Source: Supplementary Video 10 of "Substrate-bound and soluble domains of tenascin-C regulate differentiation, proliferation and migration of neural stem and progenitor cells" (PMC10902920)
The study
The authors grow neural stem/progenitor cells from embryonic day 13 mouse (NMRI) cortex as neurospheres, dissociate them, and expose them to pieces of the matrix protein tenascin-C, either coated on the dish or dissolved in the medium. They examine differentiation, proliferation and migration.

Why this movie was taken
It is the control for the soluble-domain series. Dissociated cells sit on poly-L-ornithine with PBS added instead of a tenascin-C domain, in medium with EGF, FGF2 and heparin (proliferation conditions). Single panel, transmitted light (looks like phase contrast), no fluorescent marker. The green line is a drawn overlay marking migrated distance, from manual tracking. Imaging began about 2 h after seeding, one picture every 6 min for 96 h; the 961 frames fit this, but only about half are distinct, so the effective interval may be longer. No clock or scale bar is printed. The analysis used 0.645 µm per pixel, but this file may be resized.

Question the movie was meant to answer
How do the cells move and divide over four days without any added tenascin-C domain?

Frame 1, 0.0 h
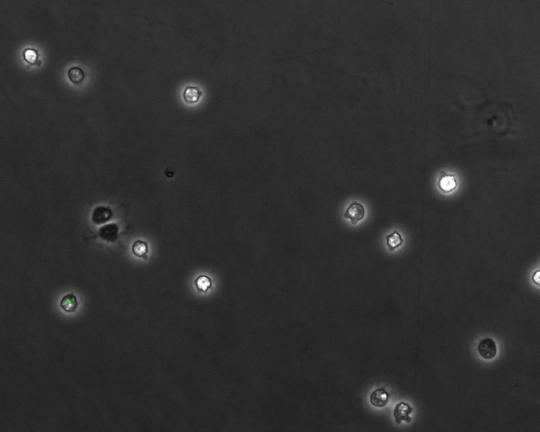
These are neural stem/progenitor cells from embryonic mouse cortex, probably a mix of radial glia-like stem cells and more restricted progenitors, now separated from the neighbours they had in the neurosphere. EGF and FGF2 drive their cell cycle and hold back differentiation, and heparin helps FGF2 engage its receptors. Poly-L-ornithine holds the cells mainly by charge and offers no specific integrin ligand, so to crawl they probably rely on matrix they secrete themselves or adsorb from the medium. With only PBS added, the movie tests their baseline: how far they move, how often they divide, and whether daughters disperse or stay together.

About two hours after seeding, the cells have settled but barely spread. Most are single, rounded and refractile, as expected for thick cells with little substrate contact. Several bear short blunt bumps or corners, including the three in the close-up, which may be first protrusions or blebs left from dissociation. None has a long process. Roundness here therefore reflects recent plating and cannot be read as mitosis. A touching pair and one single cell are phase-dark; they could be flatter or damaged, and later frames should tell. The tracked cell carries only the start of its path, so no migration is measurable yet.

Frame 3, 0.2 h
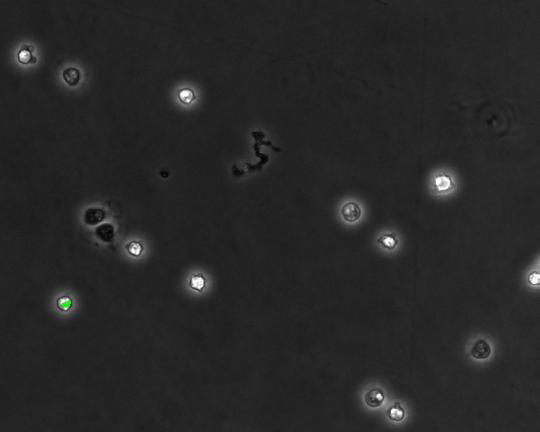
The cells are testing the substrate with short protrusions that form and collapse within about 12 minutes, but none has yet begun to crawl. One cell has withdrawn the blunt lobes on one side and become round, while its neighbour has gone from four-cornered to pointed on one side. In the lower pair, one cell has lost most of its lobes and kept a single knob. Such fast turnover suggests actin-driven protrusions or blebs that fail to hold, probably because polyornithine binds the membrane without giving integrins much to anchor to.

The single phase-dark cell has changed from oval to roughly triangular, which makes damage less likely for it; the dark touching pair remains unresolved. All cells, and a small particle among them, have shifted the same way by a similar amount, so this is field drift, and the tracked cell's short path is not evidence of migration. No cell has divided.

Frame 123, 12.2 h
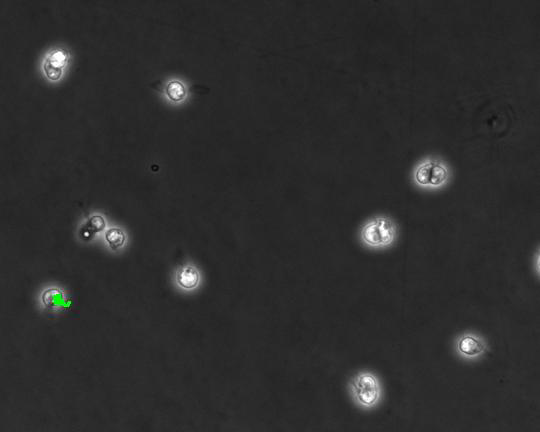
The cells now crawl and proliferate, but mostly gather into small clusters, so adhesion to one another seems to outweigh adhesion to polyornithine. Three neighbouring pairs have come together and compacted. In the middle pair, one cell crossed most of the gap between about 8 and 10 h while the other barely moved. Cadherins probably hold the pairs, as in neurospheres.

The first clear division is different: an isolated cell enlarged, then became two between 6 and 8 h, and its daughters remain attached. Other isolated cells have grown too, consistent with EGF/FGF2-driven growth. One has fine processes on opposite sides yet has hardly left its place; the tracked cell's displacement is also nearly all field drift.

The single phase-dark cell turned refractile by 10 h and then pointed, supporting viability. The dark pair split in fate: one became refractile and joined a neighbour, while the other shrank to a dark body with a bright spot, probably dying.

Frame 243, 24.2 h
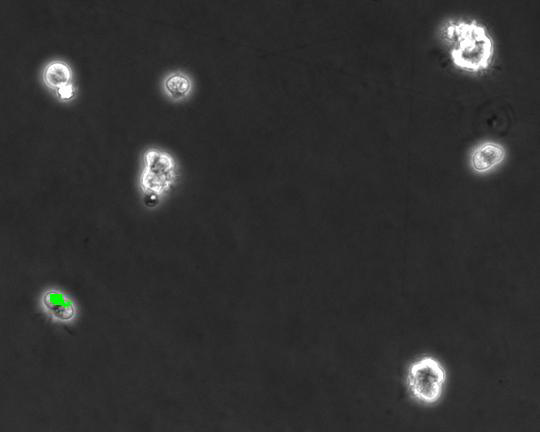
The cells now form neurosphere-like aggregates mainly by moving and fusing. Three clusters on one side, including one that entered the field, became two by 17.6 h and one by 18.4 h, each merger followed by compaction. An isolated cell crept toward the group carrying the dead cell and joined it by 19.4 h; the corpse rides along uncleared. A small particle stayed put until at least 22 h, so these displacements are real. The clusters cover several cell diameters within two hours, perhaps because cohesion lets them move as units over weakly held contacts.

Proliferation adds cells. The single cell that began phase-dark withdrew its process, rounded up from about 18 h and split between 20.0 and 20.2 h, which settles that it was alive; its daughters stayed paired until a passing cluster took them in at about 23.8 h. The tracked cell, which had barely moved, rounded up and divided in place between 22.4 and 22.6 h, showing two separating bright plates that are probably its chromosomes, and is now a doublet. Another single cell keeps re-extending processes in new directions but makes little net progress.

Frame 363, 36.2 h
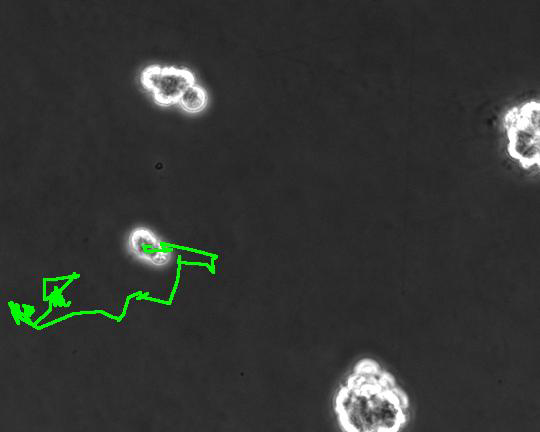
The aggregates now act as motile units, and cohesion continues to empty the dish of single cells. The tracked doublet held its place until about 27 h; its two cells then roamed together, turned back, paused near the field edge until about 33 h and crossed many cell diameters by 36 h. A small ring-like particle, in place since early in the recording, stayed put, so this travel is real. The frequent turns suggest a search without a sustained directional cue. Thin, phase-dark sheets or processes beside the upper cluster at 27-30 h are probably its actin-driven traction edges.

That cluster lost its corpse: the dead body was still attached at 24.4 h, but by 24.8-25.0 h a similar dark body with a bright spot lay free in the medium, then disappeared. Weak binding to the dead cell would explain its shedding. The cluster then moved off, took in the isolated cell nearby at about 26.2 h and compacted.

The lower cluster enlarged abruptly because a larger cluster that had entered the field by 32.4 h reached it and fused with it at about 33.6 h, compacting within about 12 minutes. Smooth round cells on aggregate edges could be mitotic or newly attached; no division is resolved.

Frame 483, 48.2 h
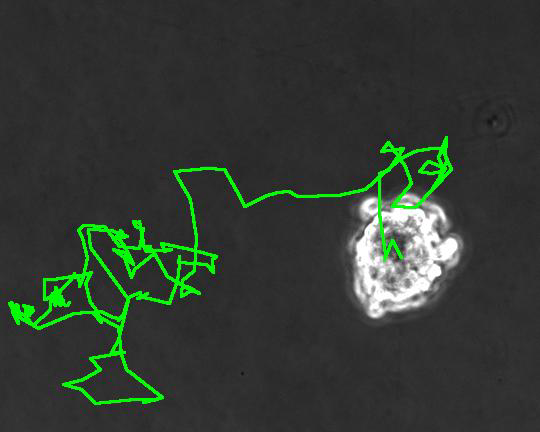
Fusion, together with the departure of other clusters, has now left one neurosphere-like aggregate in view. Two separate mergers happened almost together. The tracked doublet compacted, kept roaming and met the lower cluster at about 40.4-40.6 h; a single larger aggregate occupied the tracked position by 41 h. The upper cluster instead joined another cluster that came in from outside at about 40.6 h, and that merged body left the field by about 42 h. The tracked aggregate then crossed the field, touched a further cluster at 44.8 h and had merged with it by 45.0 h, compacting over the next hour. Cohesion, probably cadherin-based, thus outweighs the weak hold of polyornithine.

At 38-40 h the doublet and the larger cluster moved in different directions while the upper one stayed near its place and a small ring-like particle did not move. This argues against bulk flow and favours active traction by edge cells, though loosely held aggregates could also be nudged. From the merger on, the track reports the aggregate's travel, not one cell's migration.

The ring-like particle, fixed for over 40 h, was gone from its place by about 44 h as the aggregate passed, so it was displaced or picked up. Rounded cells bulge from the rim, but no division is resolved, and these size jumps reflect fusion.

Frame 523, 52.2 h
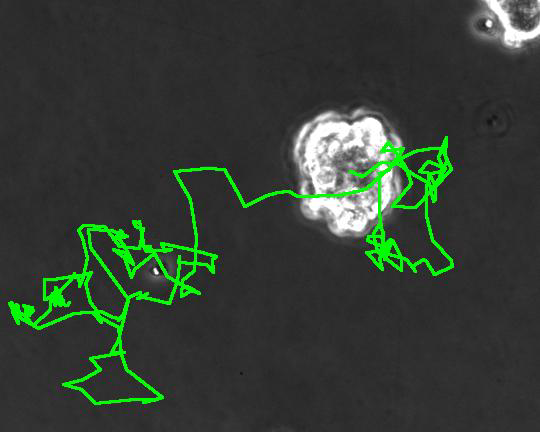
The aggregate has become a cohesive, weakly anchored neurosphere that wanders without growing visibly. It lingered near one place until about 50 h, then moved to one side, turned, and travelled nearly its own width in the last 40 minutes. Its rim bulges changed continually, suggesting that surface cells rearrange or the whole body rolls, while cell-cell adhesion, probably cadherin-based, keeps it intact.

Other aggregates passed through the field margins. One came within about a diameter by 50.9 h but moved away without fusing, so merging requires actual contact.

Fixed specks on the dish rule out field drift. Yet no broad traction sheet is visible, and small bodies, probably dead cells or debris, repeatedly appear and vanish, so rolling or local medium movement now seems more plausible than my earlier preference for edge-cell traction allowed; differing aggregate directions argue only against uniform flow. One such body stayed put for over an hour, then disappeared as the aggregate passed, either swept up or displaced. No division is resolved.

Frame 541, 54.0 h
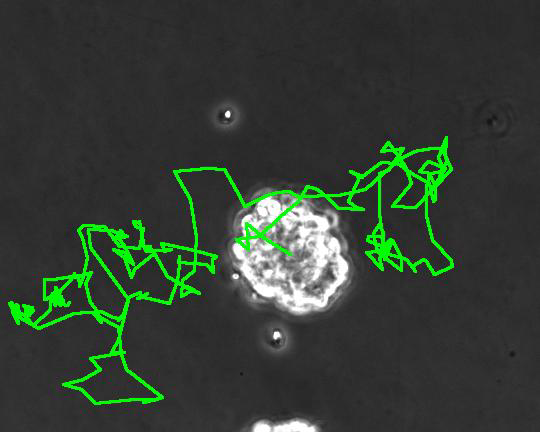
The neurosphere keeps travelling as one body, with no sustained direction. It stayed near its earlier place until about 52.8 h, crossed roughly its own diameter back toward its earlier path by 53.7 h, then partly reversed. Meanwhile its outline became notched, then lobed and elongated, and was nearly round again by 54.0 h. Either its cells pulled it out of shape and cohesion rounded it up, or an irregular body rolled to show another face; the constantly changing surface cells fit both.

During the final reversal one small body beside the aggregate stayed put. This weakens simple medium flow for that step, unless the body was stuck to the dish, and leaves rolling or traction on the underside possible. Several such bodies, dark with a bright spot, come and go; they resemble the earlier corpse and are probably dead cells or debris.

One neighbouring aggregate left the field and another reached its edge, without contact. The neurosphere shows no clear growth, and no division is resolved inside this thick, refractile mass, so proliferation cannot be judged over so short a time.

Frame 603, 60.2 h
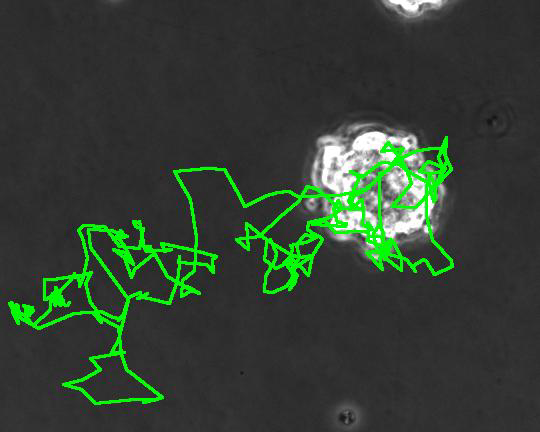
The neurosphere is still cohesive and weakly anchored, alternating between milling about and travelling, and it has begun to grow slowly. It stayed near one place until about 57 h, then moved roughly its own diameter by 60 h. Between 57 and 58 h it shifted at least half a diameter while the neighbouring aggregate hardly moved, so uniform flow does not explain that step; rolling or traction on its underside does better. A speck on the dish stays put throughout, which excludes field drift. In the last hour, however, both aggregates moved the same way by similar amounts, so shared flow remains possible then.

The sphere narrowed, rounded, became lobed by 59 h, then compacted again, as cohesion or rolling would produce. Its projected area rose by about a tenth without any merger, so division under EGF/FGF2 probably contributes, although turning of an irregular body makes so small a rise uncertain. Large smooth cells bulged from its rim, notably at 57 and 59 h. They could be mitotic, blebbing or loosely attached, but no split is resolved. Two neighbours came close and withdrew without fusing.

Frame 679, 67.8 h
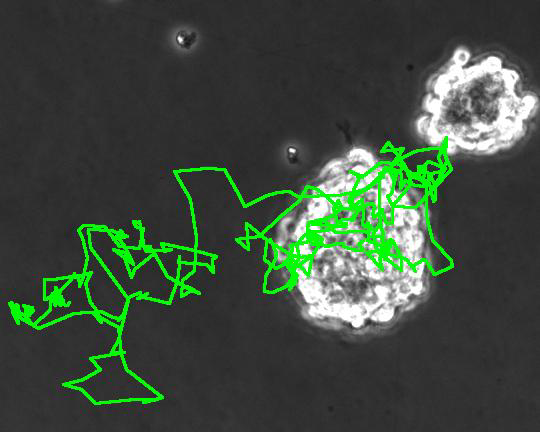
The neurosphere grows again by fusion, and cells at aggregate rims now clearly grip the dish. Another aggregate entered by 62.7 h and touched the sphere at about 64.2 h; a broad neck joined them at 64.4 h, and by 64.8 h they were one oval body. Its size roughly matches the two combined, so the jump needs no burst of division. It became more compact by 66.5 h, then lay elongated along a different axis, as surface-tension-like cohesion plus rotation or cell rearrangement could produce.

Individual cells also leave aggregates along such grips. At another aggregate, near the field edge, a branched dark process reached onto the dish from 62.8 h and lengthened; by 64.0 h a cell body had slid out along it, leaving a bipolar cell that stayed linked by a thin process until about 65.2 h. On the sphere, a flat, spindle-shaped cell reached out at 65.3 h and had withdrawn by 66.2 h, while thin dark processes persisted on another side. Such contacts, perhaps on self-secreted matrix, revive the edge-traction explanation I had downgraded, though no pull on the sphere is shown. The shape alone cannot establish differentiation. The neighbour now lies very close, not visibly fused. No division is resolved.

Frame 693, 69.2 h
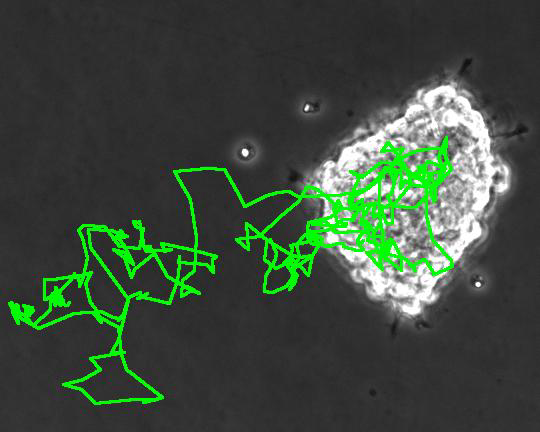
The neurosphere absorbs its neighbour, and the merged body seems to be held partly by grips on the dish. The two drew slightly apart by 68.3 h, then were joined by a broad neck at 68.7 h. The notch between them had largely filled by 69.2 h, so close approach alone had not committed them, but stable contact did. Cadherin-type adhesion probably zips the surfaces together while cells rearrange across the junction. The final projected area roughly matches the two bodies combined, so this enlargement again needs no division.

Instead of rounding up at once, the aggregate becomes angular, with thin dark processes projecting near several corners. They appeared on the outer side of the former neighbour at 68.7 h and persisted there as the body broadened. This suggests that cells at those points anchor or pull against cohesion, strengthening the traction explanation, though incomplete coalescence could also leave corners. Small bodies outside it are probably debris or dead cells; no division is resolved.

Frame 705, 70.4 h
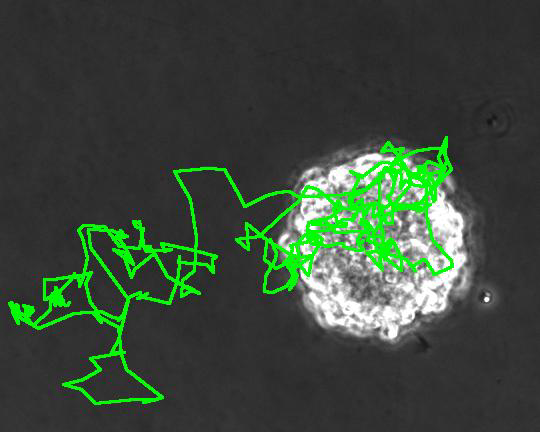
Cohesion wins over the dish grips, and the merged aggregate rounds up into a sphere. Its corners shrink as the upper processes disappear by 69.6 h, and it is nearly round by 69.8 h. The processes on the left and lower sides meanwhile lengthen while their tips hardly move, so these tips were truly anchored and stretched as the body compacted, supporting the earlier grip reading. The left process has gone by 70.0 h, through release or retraction, and the sphere then shifts toward that side and, by 70.4 h, toward the lower anchor. Contracting tethers could have pulled it, but rolling or local flow could too, as small loose bodies come and go.

At the lower anchor, one cell appears outside the aggregate at 70.0 h, where the process tip had been, probably after its body moved along the process. It rounds by 70.2 h, then disappears as the sphere reaches it, probably recaptured or simply covered. This single cell's rounding fits weakened adhesion better than mitosis, since no division is seen.

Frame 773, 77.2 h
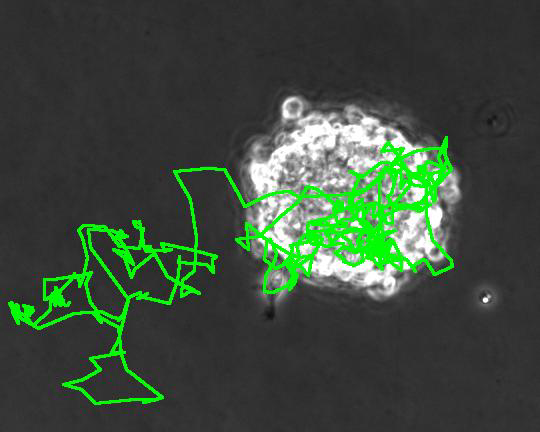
The neurosphere stays cohesive but wanders back and forth, holding the dish only through brief contacts. It crept one way until 73.8 h, reversed by 76.1 h, then moved about a quarter of its diameter in a new direction. A small body beside it stayed put throughout, so this is not field drift. Other bodies, probably dead cells or debris, came and went, so local flow still cannot be excluded.

The lower anchor was gone by 71.5 h. By 77.2 h a cell protruded from another side with a phase-dark foot, but the sphere had not moved directly toward it, so it may be a stretched, trailing grip rather than the motor. The sphere's coarse, darker surface patch also changed place, as rolling or rearrangement would produce.

Its projected area rose modestly, mostly after 74.9 h, without a visible merger. Division probably contributes under EGF/FGF2, but flattening or unseen capture of small clusters could too. Smooth round rim cells, one now protruding far, could be mitotic or loosely attached; none is seen splitting.

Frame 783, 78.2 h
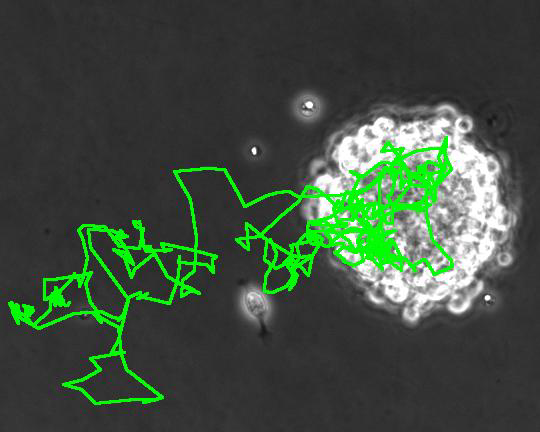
The neurosphere has lost a cell, because this cell's grip on the dish proved stronger than its hold on its neighbours. Its dark feet, two by about 77.5 h, stayed nearly in place while the sphere travelled away from them, fastest between 77.5 and 77.9 h. The cell was stretched into a spindle at the rim, then drew back toward its lower foot and stood alone by 78.2 h, oval and without its side process. This supports the trailing-grip reading: the anchor held one cell but did not pull the sphere along.

The sphere's coarse, darker patch moved from the rear upper side to the leading side, as a body rolling forward would show, though surface rearrangement remains possible. Three small bodies, two probably uncovered or shed as it left, barely moved, so neither field drift nor strong flow explains the step, unless they are stuck. Rim cells again change places; no division is resolved and the sphere's area is similar.

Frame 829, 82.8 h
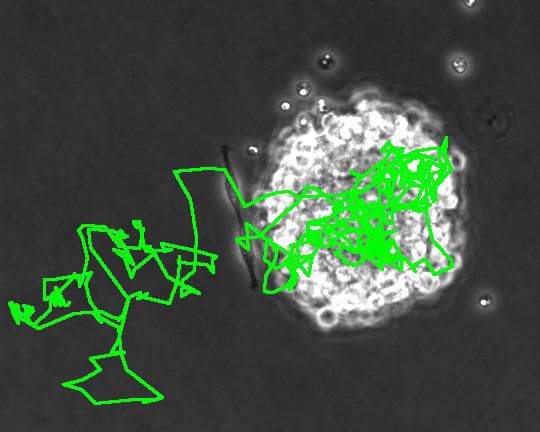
The cell that broke from the neurosphere stays alive, divides, and its daughters spread on the dish. It first lengthened into a bipolar spindle, then withdrew both processes and was round and refractile by 79.6 h; by 79.8 h it was cleaved into two, joined at a narrow waist. The pair stayed compact, turning so that it sometimes looked like one cell, until about 81.0 h. Both daughters then flattened end to end, and by 82.0 h they formed one very long, thin, phase-dark line with two cell bodies. Division outside the sphere shows that the cycle under EGF/FGF2 does not depend on continued contact with the aggregate. The flat shape shows that such cells can grip this substrate well, probably on self-made matrix; shape alone does not show differentiation.

The neurosphere moved away until about 79 h, paused, then swung back, fastest between 79.7 and 80.5 h, and now nearly touches these processes. A thin process on its lower side stayed anchored until about 79.7 h and could have tugged it back, though rolling fits too. Its projected area rose by nearly a fifth with no merger in view, so division probably enlarges it as well, though flattening could contribute. Two small bodies stayed put, excluding field drift, while others, probably dead cells or debris, collected beside it.

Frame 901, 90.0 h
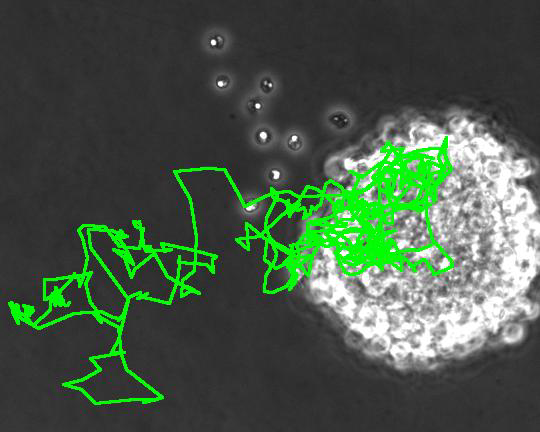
The neurosphere takes in another aggregate, appears to take back the cells it lost, and keeps growing. The two flat daughters stayed spread until about 83.2 h and then rounded up at 83.4 h; by 83.6 h only one compact refractile body, perhaps both together, lay just outside the advancing sphere. It was no longer separate by about 85 h, probably recaptured, or merely covered. Spreading here is therefore reversible.

A smaller aggregate had entered by 83.6 h. It touched the sphere at about 85.4 h, was joined broadly at 85.6 h and was hardly distinguishable by 86.0 h, so the merger is directly visible. After compaction the projected area was about a tenth above its level just before contact. A further rise of about a tenth by 90.0 h came without a merger in view, so division probably contributes, though flattening could too.

The sphere drifted one way until 86.4 h, along with the loose, probably dead bodies, as shared flow could produce. It then reversed by over a third of its diameter within about an hour while most bodies left the opposite way, which favours rolling or traction over uniform flow. Paired round cells on its rim at 87.6 h could be daughters, but no split is seen.

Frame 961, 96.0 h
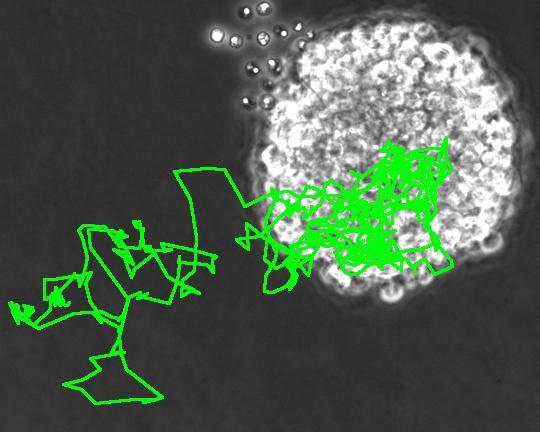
The neurosphere ends the recording cohesive, still weakly anchored and still growing. It travelled roughly 40% of its diameter, mainly in the first hour and again between 92 and 94 h, and was nearly still after 95 h. No cell visibly spread onto the dish. Its projected area rose by about a quarter, mostly between 91 and 94 h, without a visible merger; a small aggregate that crossed the field margin at about 91.2-92 h never came near it. Division under EGF/FGF2 probably contributes much of this, but flattening or rotation could too.

The small bodies beside it, probably dead cells or debris, increased from about nine to thirteen. Some may have been shed and others uncovered. A smooth round cell bulged out at 94 h and two lay nearby at 95 h, which is suggestive of mitosis, but no split is resolved.

Without added tenascin-C, then, these cells mainly cohere, fuse, grow and wander together. The long track largely records aggregate movement, and only a few divisions, all of cells outside large aggregates, could be identified, so this movie cannot give a proliferation rate.

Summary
Embryonic cortical stem/progenitor cells balance weak hold on polyornithine against strong mutual adhesion, probably cadherin-based, while EGF/FGF2 promote proliferation. At 0 h about fifteen mostly single, rounded cells lay in view, extending short-lived protrusions. By 12 h they were pairing, and one isolated cell had divided; two more, including the tracked cell, divided at 20 and 22.5 h. Clusters then roamed and fused, while others left the field, so that one aggregate remained in view at 48 h. Further fusions followed at about 64.3, 68.7 and 85.5 h. Anchored processes stretched as the aggregate rounded by 70 h, and one cell was left behind at 78 h, divided at 79.8 h, and its daughters spread and were later recaptured or covered. The neurosphere also grew between mergers: its projected area rose by about a third from 48 to 63 h and by about 40% from 71 to 85 h. Between 77 and 96 h it nearly doubled, with the small merger explaining at most about a quarter of the gain. Division probably caused much of the rest, although flattening could contribute. It ended cohesive and weakly anchored, with about thirteen small bodies, probably dead cells or debris, beside it.

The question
The movie answers partly. Movement is clear: single cells make little net progress (0-24 h), whereas small clusters travel far with frequent turns (36 h) and merge into a neurosphere that wanders back and forth (60-96 h). The track reports a doublet from 22.6 h and a merged aggregate after about 40.6 h, so its full length is not one cell's migration. Division is only partly shown. Three early divisions (7.6-8.0, 20.0-20.2 and 22.4-22.6 h) and one late division outside the sphere (79.6-79.8 h) can be seen. Enlargement between mergers supports continued proliferation, but fusion and unresolved cells prevent a rate. A tenascin-C effect needs the companion movies and several control fields: the study's coated-series polyornithine control formed much smaller aggregates and left many cells immobile.

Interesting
Neurospheres here form largely by fusion, so they are not clonal. I am very sure of fusion, less so of its share in the final size. Other work likewise finds that neural progenitors stick after seconds of contact and that spheres fuse, and questions clonality [PMC3367915]. Mixing cells carrying different fluorescent labels, with nuclear tracking and EdU, would separate fusion from division.

Aggregates wander more than their single cells. Changing surface patches and bodies that stay put suggest rolling or traction on the underside, and a speck fixed on the dish excludes field drift after the first hours, but local flow remains possible; I am moderately unsure. Neurospheres are also reported to move spontaneously, partly by tiny beating surface processes (cited in PMC3367915), which this movie is too slow to show. Mosaic labels, free beads in the medium, fast imaging and myosin or integrin inhibition would distinguish these.

A cell's dish grip can exceed its hold on neighbours. At 77-78 h its feet stayed in place while the sphere moved away, and the freed cell lengthened, divided and its daughters flattened; at about 63-64 h a cell slid out of another aggregate along a process. The separations are well supported; their cause is less certain. They could mark cells with more integrin or self-made matrix, perhaps the kind that tenascin-C would influence. Live cadherin and adhesion reporters, integrin-blocking antibodies and later lineage staining would test this.

